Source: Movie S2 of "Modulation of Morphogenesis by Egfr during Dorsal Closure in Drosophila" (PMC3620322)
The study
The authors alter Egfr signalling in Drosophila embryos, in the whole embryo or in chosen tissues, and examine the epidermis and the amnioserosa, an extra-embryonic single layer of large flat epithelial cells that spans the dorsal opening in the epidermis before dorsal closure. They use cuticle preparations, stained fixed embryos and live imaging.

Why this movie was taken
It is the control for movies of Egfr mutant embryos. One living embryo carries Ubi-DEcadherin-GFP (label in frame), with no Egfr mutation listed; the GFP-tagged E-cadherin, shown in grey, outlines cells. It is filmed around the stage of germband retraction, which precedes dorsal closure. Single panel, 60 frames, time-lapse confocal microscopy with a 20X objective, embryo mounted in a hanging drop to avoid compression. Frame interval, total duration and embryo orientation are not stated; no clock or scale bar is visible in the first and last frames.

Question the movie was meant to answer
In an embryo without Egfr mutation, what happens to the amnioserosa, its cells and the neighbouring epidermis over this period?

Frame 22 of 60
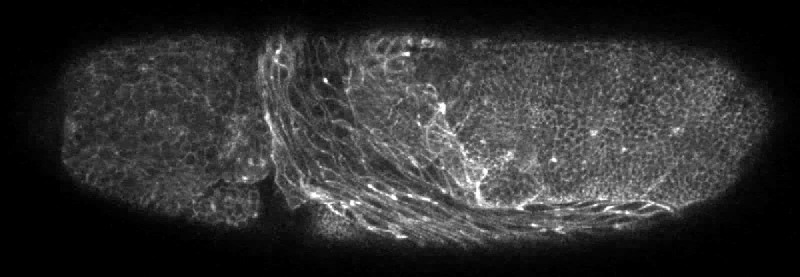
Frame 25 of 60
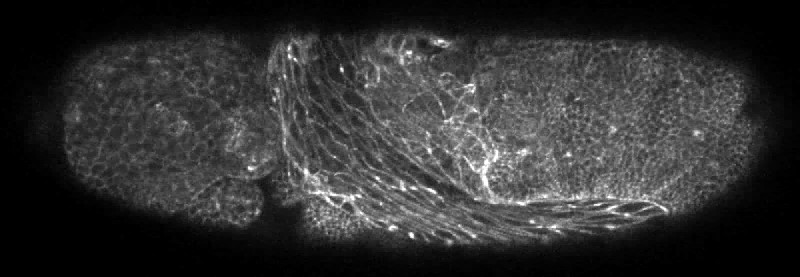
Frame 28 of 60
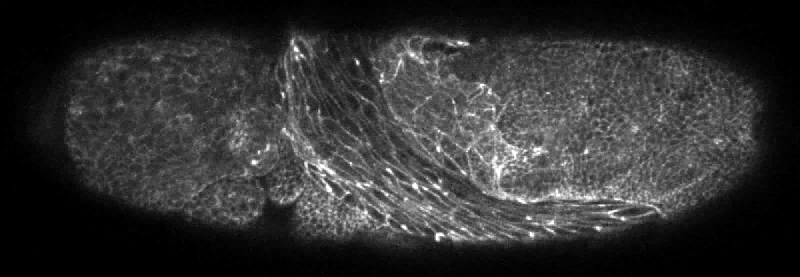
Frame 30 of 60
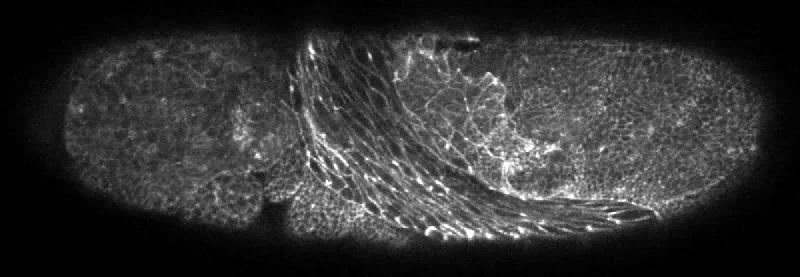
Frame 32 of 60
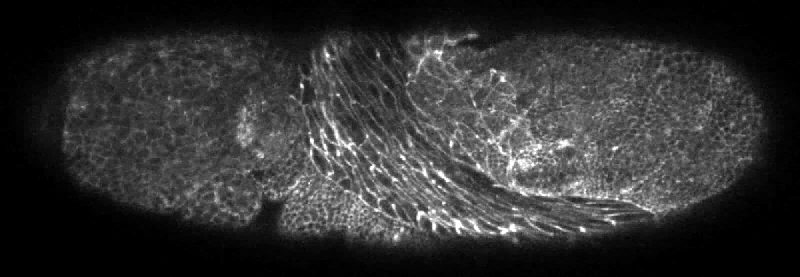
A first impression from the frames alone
A cadherin-rich head patch condenses into a compact crescent while the trunk retracts. Seen: from about frame 22 a patch of dense DE-cadherin-GFP becomes visible in the head epidermis beside the amnioserosa. It brightens by frames 32 to 39 and is a small hooked crescent by frames 46 to 60, staying roughly in place while the amnioserosa and germband move. The notes do not treat it. Inference: this is an epithelial placode constricting and folding inward, most plausibly the optic lobe primordium given its position and stage. Established: that placode invaginates from the posterior head around this stage, and earlier work links Egfr signalling to DE-cadherin behaviour in embryonic head neural primordia. If so, this control movie carries an unplanned readout of Egfr-dependent head morphogenesis.

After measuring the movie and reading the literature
Optic lobe rudiment probably folding in, seen incidentally
In one control fly embryo, a cadherin-bright patch at the back of the head tightens into a small crescent over about an hour and a half, most likely the well-known infolding of the future optic lobe, though no marker or depth section in the movie proves that.

Two tests the interpretation needs could not be run: an optic lobe marker and optical sections. The movie is a projection, so identity and inward folding are inferred.

What is seen, in one patch of one embryo: as the germband shortens, head epidermis just in front of the head-trunk boundary becomes bright with E-cadherin and draws together. It is a loose speckled area at about frame 22, a bright mesh of small apices by frames 32-39 and a narrow crescent by frames 46-60. Raw signal rises from 100 to 152 by frame 39 and half-maximum area falls from 668 to 320 px. After that raw signal gains only 9 percent; the further climb of the contrast ratio, to 3.44, comes mostly from dimming of the surrounding head. Bleaching or scaling cannot explain the first phase. From frame 28 the patch shifts about 21 px, head controls 9-11 and the germband about 160. Total excess signal also grows about 1.6-fold in raw units, so rolling or stacking in the projection probably contributes, most of all before frame 28.

The best explanation is the optic lobe placode constricting and turning inward (about 75 percent), from place, stage and form. Support from other embryos is thin. S1 begins with a bright streak in a similar place that fades over about ten frames, as expected for a placode finishing internalisation, but rotation could do the same. Of four head sides in S1 and S6, one is clear, two are weak and one shows nothing. No other movie opened films the full sequence.

The claim that this is a readout of Egfr-dependent head morphogenesis is not supported: 0 of 3 mutant movies give a matched sequence. S3 and S4 do not complete retraction and lose surface integrity; S5 begins after the event. S5 has two bright patches beside the exposed brain, but their identity is unknown and one fades while the other persists.

The source paper does not mention the patch in the passages read. Fig 2A,B, the stills of this movie, stop at 47.5 min, before the crescent is clear. The process is established: PMC5359570 states that the optic lobe placode invaginates by apical constriction at stages 12 and 13, and PMC6176933 gives the same timing and an E-cadherin-positive neuroepithelium. Collapse of Egfr mutant head ectoderm is in PMC10108703. What remains is an incidental live view of a known event.

A decisive check would be z-sections with FasII or sine oculis, in controls and in Egfr mutants with apoptosis blocked.

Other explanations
1. Another fold at the head-trunk border (dorsal ridge, gnathal groove, eye-antenna primordium), about 15 percent. For: same neighbourhood; a nearby lobe brightens and fuses in frames 16-47. Against: crescent is separate from those grooves; the eye-antenna primordium is internalised later, in head involution. No marker excludes it.
2. Rolling or focus bringing a static bright patch into view, about 6 percent as whole cause. For: lower-flank epidermis enters view in frames 20-30, total excess rises, and the patch moves 21 px against 9-11 px for head. Against: from frame 28 to 39 raw disc mean still rises 119 to 152 and half-maximum area falls 597 to 320 px. A contribution, especially before frame 28, is likely. Not tested with z-stacks.
3. Gain, bleaching, scaling or saturation, about 2 percent as whole cause. Against: raw patch signal rises while reference tissue dims; almost no saturated pixels locally after frame 1. For: reference dimming does inflate the ratio after frame 39.
4. Dying cells or debris, about 2 percent. Against: ordered fine mesh, unlike rounded bright cells in S4. No death marker.

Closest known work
Nearest: PMC5359570 (opened), which states that the optic lobe placode invaginates by apical constriction in stages 12 and 13, citing earlier work. Same place, stage and proposed process; differs in imaging the adjacent eye-antenna primordium by light sheet with other reporters.
PMC6176933 (opened): dense ectodermal patch at stage 11, invagination between stages 12 and 13, E-cadherin and FasII in neuroepithelium; no surface time course in passages read.
PMC5937791 (opened): patterning of the optic placode in dorsolateral head.
PMC10108703 (opened): Egfr mutant amnioserosa then head ectoderm collapse, apoptosis in grooves including the ocular segment; crescent not described in passages read.
PMC5204121 (opened): Egfr in embryonic brain; cites Dumstrei 1998 and Daniel 1999, neither opened. The Egfr/DE-cadherin paper the first reader alludes to was not found by search, so that lead is unchecked.
Left as new: only an incidental live DE-cadherin-GFP view of one patch in one embryo, not a new process.

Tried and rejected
Brightest-spot search rejected: it caught amnioserosa early and merged regions late; replaced by seeded tracking. S3: no persistent matching crescent; a short-lived rosette near frame 36 cannot be assigned; delayed retraction makes absence uninformative. S4: germband still extended, head surface breaks up from about frame 20. S5 starts after the event. S6 upper side gave 1.13-1.25, no signal; tissue already internal is one possible reason, not shown. S7-S9 not opened (five-movie limit; stage 15 amnioserosa). Searches found no live DE-cadherin record of optic placode infolding in the titles and openings returned, which does not establish absence in print.

